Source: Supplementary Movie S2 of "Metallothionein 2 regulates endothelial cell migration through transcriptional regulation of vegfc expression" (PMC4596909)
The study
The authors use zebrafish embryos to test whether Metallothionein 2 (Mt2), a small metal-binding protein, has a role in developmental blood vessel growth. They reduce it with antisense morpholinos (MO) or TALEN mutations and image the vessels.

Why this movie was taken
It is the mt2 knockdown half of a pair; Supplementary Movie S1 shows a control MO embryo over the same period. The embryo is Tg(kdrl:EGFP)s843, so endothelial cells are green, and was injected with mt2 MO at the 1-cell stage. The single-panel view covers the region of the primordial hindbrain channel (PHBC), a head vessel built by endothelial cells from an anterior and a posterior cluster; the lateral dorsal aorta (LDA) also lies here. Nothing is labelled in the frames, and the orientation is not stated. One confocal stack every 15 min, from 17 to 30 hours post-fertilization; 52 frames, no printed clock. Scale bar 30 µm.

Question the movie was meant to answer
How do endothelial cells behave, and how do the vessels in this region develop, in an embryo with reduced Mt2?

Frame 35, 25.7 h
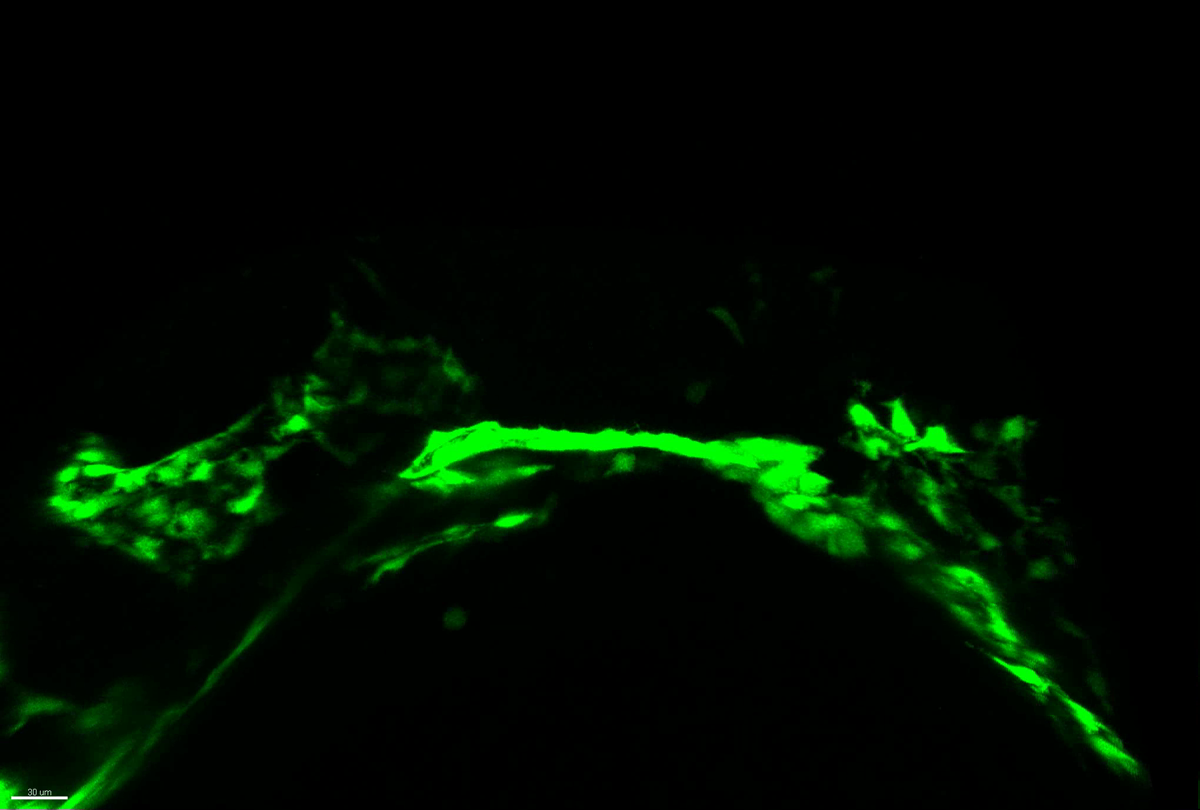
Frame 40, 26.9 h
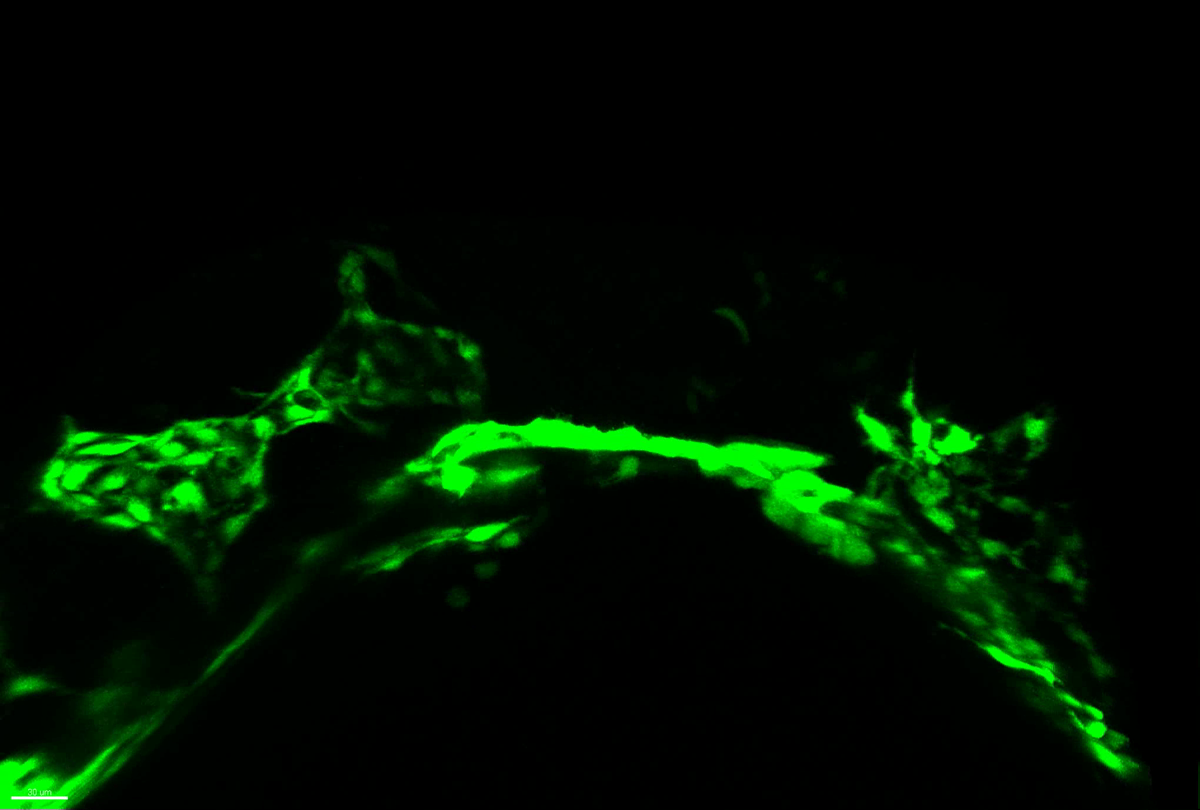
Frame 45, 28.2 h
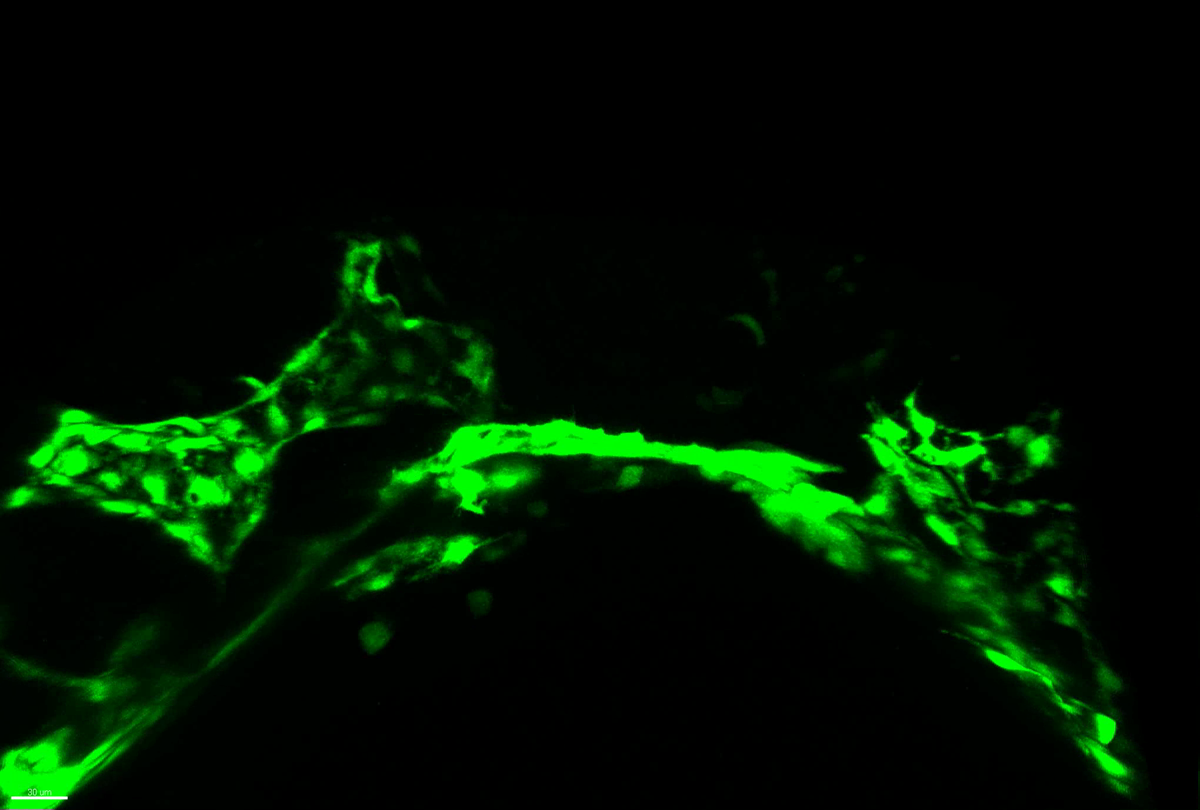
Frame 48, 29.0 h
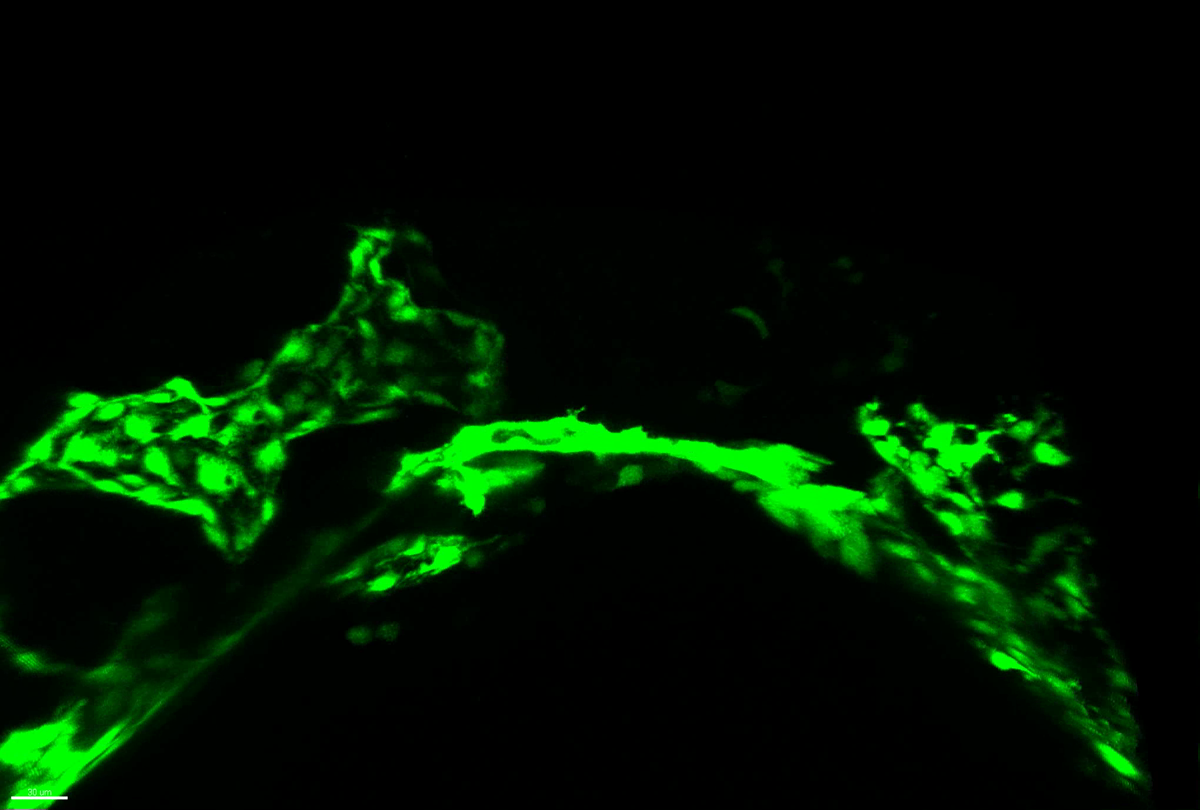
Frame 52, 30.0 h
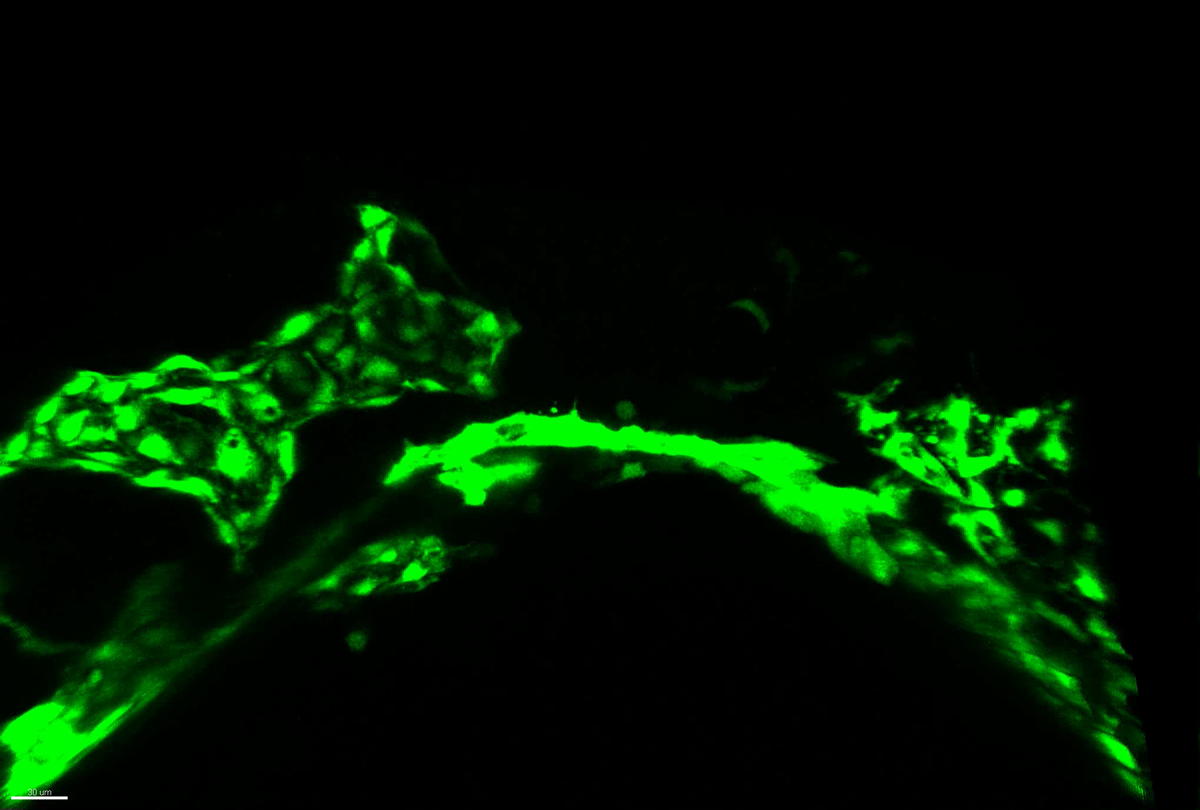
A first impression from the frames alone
A long-lived round hole appears to circle within one endothelial-reporter cell. Frames: one mesh cell holds a sharp, round, reporter-free hole, roughly 5 µm wide by the scale bar, from about 25 h to the end. It does not collapse, but its place in the cell changes in order: the side away from the arc until about 28.0 h (frame 44), then the base at 28.5 h (46), the opposite side at 29.0-29.5 h (48-50) and the top at 30.0 h (52). That is about three quarters of a turn in 2-2.5 h, while the cell stays rounded and bright among flattening neighbours. Established: endothelial vacuoles that feed a lumen usually fuse or open to the surface, and phagocytic cells carry long-lived inclusions. Inference: the cell may be rolling, or carrying a vacuole or engulfed body around its nucleus. It could be a phagocyte or a hematopoietic cell rather than a wall cell. The notes record the hole but not its ordered movement or what it contains.

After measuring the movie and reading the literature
A vacuole circles inside one rounded vessel cell
In one cell of one zebrafish embryo with reduced Mt2, a 4 µm reporter-free bubble persists for at least three hours and, in the last two, its position swings about 250 degrees around the cell in one direction.

What cannot be tested comes first. The movie has one reporter, no z-stack, and one embryo per condition, so the hole's content, the cell's identity and any link to Mt2 loss are open.

What is seen concerns one cell. A large compact cell in the anterior cluster holds one dark disc, 3.7-4.3 µm wide, in 14 of 14 frames from 39 to 52. It is probably the same disc from frame 35; earlier identity is weak in frames 32-34. Measured from the cell centroid, the disc shows no net forward turn in frames 39-45, then covers about 253 degrees in one direction between frames 44 and 52, 0.7 turn in 2 h. The first reader's order of positions is therefore right. Since the angle is relative to the cell, tissue drift cannot produce it.

It did not repeat. Of two holed cells in this movie, one circled; the other did not in the frames where it could be measured. The control movie has no comparably persistent hole, but it is more saturated, so this is a weak negative.

Before the cell saturates, the disc lies in a dim rim beside a brighter, nucleus-like lobe. This favours a cytoplasmic vacuole over a nucleolus. It neither fuses nor opens in three hours, unlike a typical lumen-feeding vacuole. Engulfed material is plausible, given the mild head necrosis in these morphants, but uptake was not seen and the authors report no apoptotic endothelial cells.

Does the cell roll? A polar outline test recovered imposed rotations in 56 of 56 synthetic cases, yet matched 0 of 6 large hole steps in the real cell. The halo agrees, but includes still neighbours and so is biased to zero. Against this, the outline followed the hole in two small early steps, fitted the hole's turn better than no turn in 2 of 6 large steps, and in frames 51-52 the disc sits at a pointed end facing upward. The cell also moved less through the mesh than rolling without slip would need. I favour displacement within the cell (65%) over rolling (25%); tumbling out of plane remains possible.

The passages read and Figs 1, 3 and S1 do not describe this cell; other figures were judged from legends. The nearest paper opened shows phagosome transport in zebrafish microglia. What remains new is slow one-way circling in a single vessel-reporter cell: real, ordinary in kind, and n = 1.

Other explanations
1. Whole cell rolling: about 25%. For: smooth one-way turn, small-step outline agreement, pointed end in frames 51-52. Against: 0 of 6 large steps matched; cell moved about 23 px (12 µm) relative to the mesh over frames 44-52, against about 40 µm for rolling without slip at 9 µm radius. Tumbling out of plane is not excluded.
2. Nucleolus in a turning, GFP-filled nucleus: about 8%. Against: 4 µm, very dark, outside the brightest lobe in frames 35-38.
3. Lumen-forming endothelial vacuole: about 15%, within the vacuole class. Against: no fusion or opening in over 3 h.
4. Tissue gap or transcellular hole: about 7%. Against: constant size and travel with the cell. For: so dark a hole needs little reporter above or below it, and whether frames are slices or projections is not stated.
5. Different holes opening and closing: about 5%. Against: one hole of constant size in 14 of 14 frames. For: 15 min sampling, and small extra pits in frames 40, 49, 51, 52.
6. Drift or compression artefact: below 2%.
Rivals 1 concerns mechanism; 2-6 concern identity.

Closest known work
Nearest opened: PMC9674339 (passages). Zebrafish microglia form phagosomes at branch tips or the cell body and carry branch phagosomes to the body. Same: an in vivo phagosome moves within a phagocyte. Differs: inward transport, not slow circling; no endothelial reporter. Left as new: only the slow one-way circling of one long-lived vacuole in one kdrl-reporter cell.
PMC6031709 (passages): microglia engulf apoptotic kdrl:EGFP ECs at 3-3.5 dpf; there the GFP cell is prey, and the stage later.
PMC3485219 (passages): maturation of phagosomes in cultured non-professional phagocytes; no circling in the passages seen.
Abstracts only: PMC3899873, PMC7307772 (endothelial vacuoles that form lumen; this one does not fuse or open); PMC6527386 (nuclear motion review).
Searches 19, 25, 26, 33, 34 found no closer match; several returned mostly off-topic papers, so this is weak evidence of absence.

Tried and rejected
Wide-window automatic tracking slipped into background gaps and was replaced by hand seeds with a 4 px window. First control detector run gave no output; redone. My first rotation test had no synthetic control and was read as inconclusive; a check added one, and lowered rolling. Drift, duplicates and saturation checked. Second holed cell: angle unreadable before frame 48. Not runnable: 3D tracking, nuclear or lysosomal labels, replicate embryos.

